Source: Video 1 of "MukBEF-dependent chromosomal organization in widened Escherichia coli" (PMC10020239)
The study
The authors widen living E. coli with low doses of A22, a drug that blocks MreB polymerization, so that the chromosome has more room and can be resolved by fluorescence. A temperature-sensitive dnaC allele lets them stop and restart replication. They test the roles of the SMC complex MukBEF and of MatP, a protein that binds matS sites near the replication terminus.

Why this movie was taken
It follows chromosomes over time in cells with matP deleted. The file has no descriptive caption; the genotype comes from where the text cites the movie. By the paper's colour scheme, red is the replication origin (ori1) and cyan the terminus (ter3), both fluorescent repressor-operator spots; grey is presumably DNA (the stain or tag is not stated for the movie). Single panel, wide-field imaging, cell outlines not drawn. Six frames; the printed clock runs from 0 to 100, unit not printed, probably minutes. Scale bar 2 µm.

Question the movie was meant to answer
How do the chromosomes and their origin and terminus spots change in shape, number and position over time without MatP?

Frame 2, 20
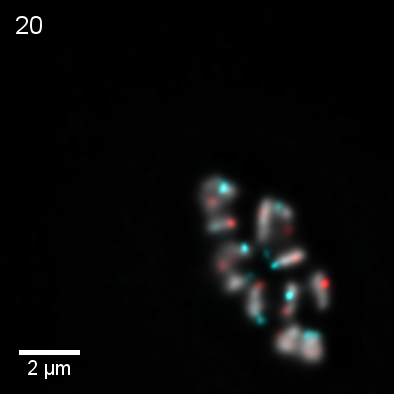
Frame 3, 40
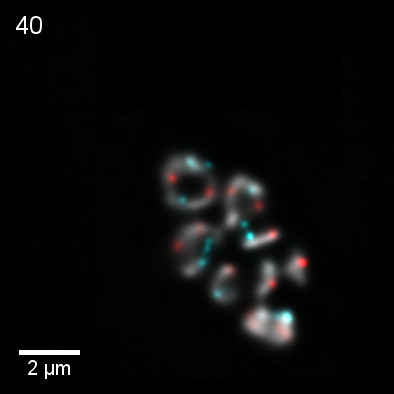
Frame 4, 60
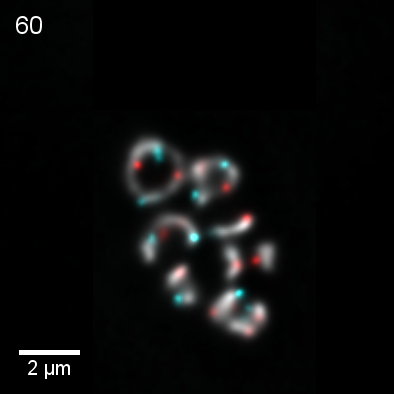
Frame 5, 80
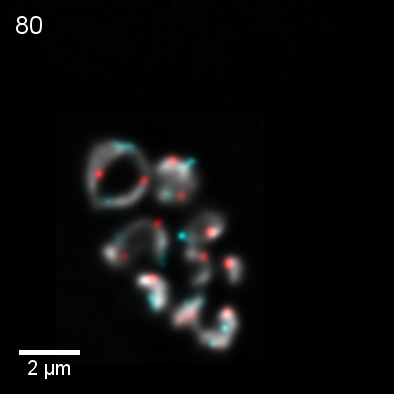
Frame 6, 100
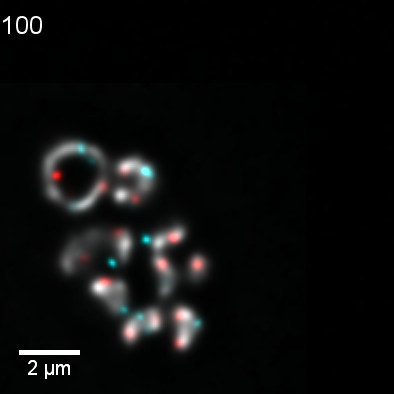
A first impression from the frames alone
Two separate nucleoids join into one ring that keeps ori1 and ter3 alternating. Seen: at clock 0 and 20 these are two distinct nucleoids, the clearest reading being one ori1 and one ter3 each. By 40 they form a nearly closed DNA ring with two ori1 foci opposite each other and ter3 in both arcs. The ring reaches about 2 µm by 60 and keeps this order to 100. Separated chromosomes normally move apart, so this looks like resolved bodies coming back into contact. Inference: two complete sisters in one widening, undivided cell may each spread along the periphery until they touch end to end. A single partly replicated chromosome, or two crescents in adjacent cells, is still possible. The stability of the order over 60 clock units suggests something holds it, such as confinement, sister exclusion or tethering at the joins.

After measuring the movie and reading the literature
Two sister chromosomes appear as one ring
In one bacterial cell lacking MatP, two chromosome copies that first look like two bars come to outline one large ring with start and end points alternating, which the authors already report and whose last frame they print, mirrored, in their Figure 4E.

When a bacterium has copied its circular chromosome, the two copies must be unlinked and moved apart. Here, in one E. coli cell without MatP and widened by A22, two DNA bars become the outline of one large ring.

What cannot be shown comes first. Whether the DNA is truly joined is untested, and the test available went against it: the ring closes at grey levels of 38, 46, 55 and 53, while its contact with the neighbouring nucleoid reaches 42, 61, 55 and 52. Blur could therefore close it. At clock 40 a modest threshold splits it into two arcs, each with one origin. At clock 0 the bars are no better connected than other body pairs in the field; at clock 20 they are somewhat better connected (0.58 of peak against 0.11-0.46). No z-stack, membrane stain or matP+ movie exists.

What is seen holds for one followed cell. The ring outline grows from 1.40 to 1.85 um in ridge diameter. Origins move apart at five of five steps, 0.69 to 1.55 um, and ori-ter-ori-ter order is present in six of six frames, though crowded at clock 0. The upper terminus is often two spots. DNA is about 2.0-2.5 times that of isolated one-origin bodies, two references per frame and display-scaled. A neighbour shows the same order in two of five frames; elsewhere its second terminus is not detected.

So two sisters in one undivided cell is very likely. 'Separate bodies rejoining' is not established, nor is continuous linkage from the start, which I put at even odds. Neither catenation, covalent dimerisation, tethering nor a MatP cause can be read here.

The source paper already states the finding: 10.5% of replicating matP-deleted cells form one larger ring with this order. Figure 4E left is this very ring, mirrored, at clock 100: residual 0.71 px against 24.5 px unmirrored, ranking first of 52,552 candidate spot sets. Its outline encloses the ring in one cell. Figure S7B shows more. Figures 1-3, S4, S6 and S8 do not show the time course.

Earlier work in widened MatP+ cells describes a figure-eight resolving into two toroids, and TopoIV loss is known to give apparent fusion of DNA masses. In rod cells without MatP, terminus copies part early, which sits awkwardly with a simple decatenation defect.

The movie adds one cell's route to a published endpoint and a caution that closure is unresolved. Interest is low.

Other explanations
(1) Two crescents meeting end to end without a DNA join, or separated sisters that touched again (the first reader's emphasis): 0.4. For: the clock 0 gap, two arcs each with one ori1 at threshold 55 at clock 40, and closure no brighter than contact with the neighbour. Against: origins move apart at 5 of 5 steps (which is compatible with the ends touching) and a bridge at clock 20. (2) One ring tilted or folded at clock 0-20: overlaps the main view, not excluded as no z-stack is given; the pad limits height to about 1 um. (3) One partly replicated chromosome: about 0.05; two well separated ter3 territories and about double DNA argue against. (4) Two adjacent cells: about 0.03; the printed outline encloses the ring. (5) Splice or registration artefact: about 0.02. (6) Catenane versus covalent dimer (dif or homologous recombination): cannot be separated here. (7) Stable order from crowding alone: four random points alternate 1 time in 3 and six frames of one cell are not independent, so tethering is not shown.

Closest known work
PMC10020239 (opened, source): nearest; same strain, phenomenon and very cell. Left as new: only one cell's time measurements and the caution that closure is unresolved. PMC7305307 (opened, passages): widened MatP+ E. coli with the same labels go from toroid to split toroid, figure-8 and two separate toroids; large cells often fail to segregate. No alternating single ring in the passages read. PMC8934667 (opened, passages): TopoIV loss gives apparent fusion of DNA masses within 20 min; rod cells, no ring or order. PMC4738335 (opened, passages): in deltamatP, sister ter3 part early, 2 min against 9 min, which sits awkwardly with a simple decatenation defect. PMC7394560 and PMC6522522: search abstracts only.

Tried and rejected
Ring continuity by brightness: rejected as proof, since closure equals the saddle to the neighbour; my earlier 'never a gap' reading is withdrawn. Link at clock 0: ratio 0.31, not distinguishable from other body pairs. Bodies approaching: origins move apart. Unmirrored Fig 4E match: fails. DNA totals after clock 40: dropped, ring merges with its neighbour and field brightness rises 0.93M to 1.46M. Tests that cannot be run: z-stack, membrane, arm markers, matP+ control, photobleaching at the joins.

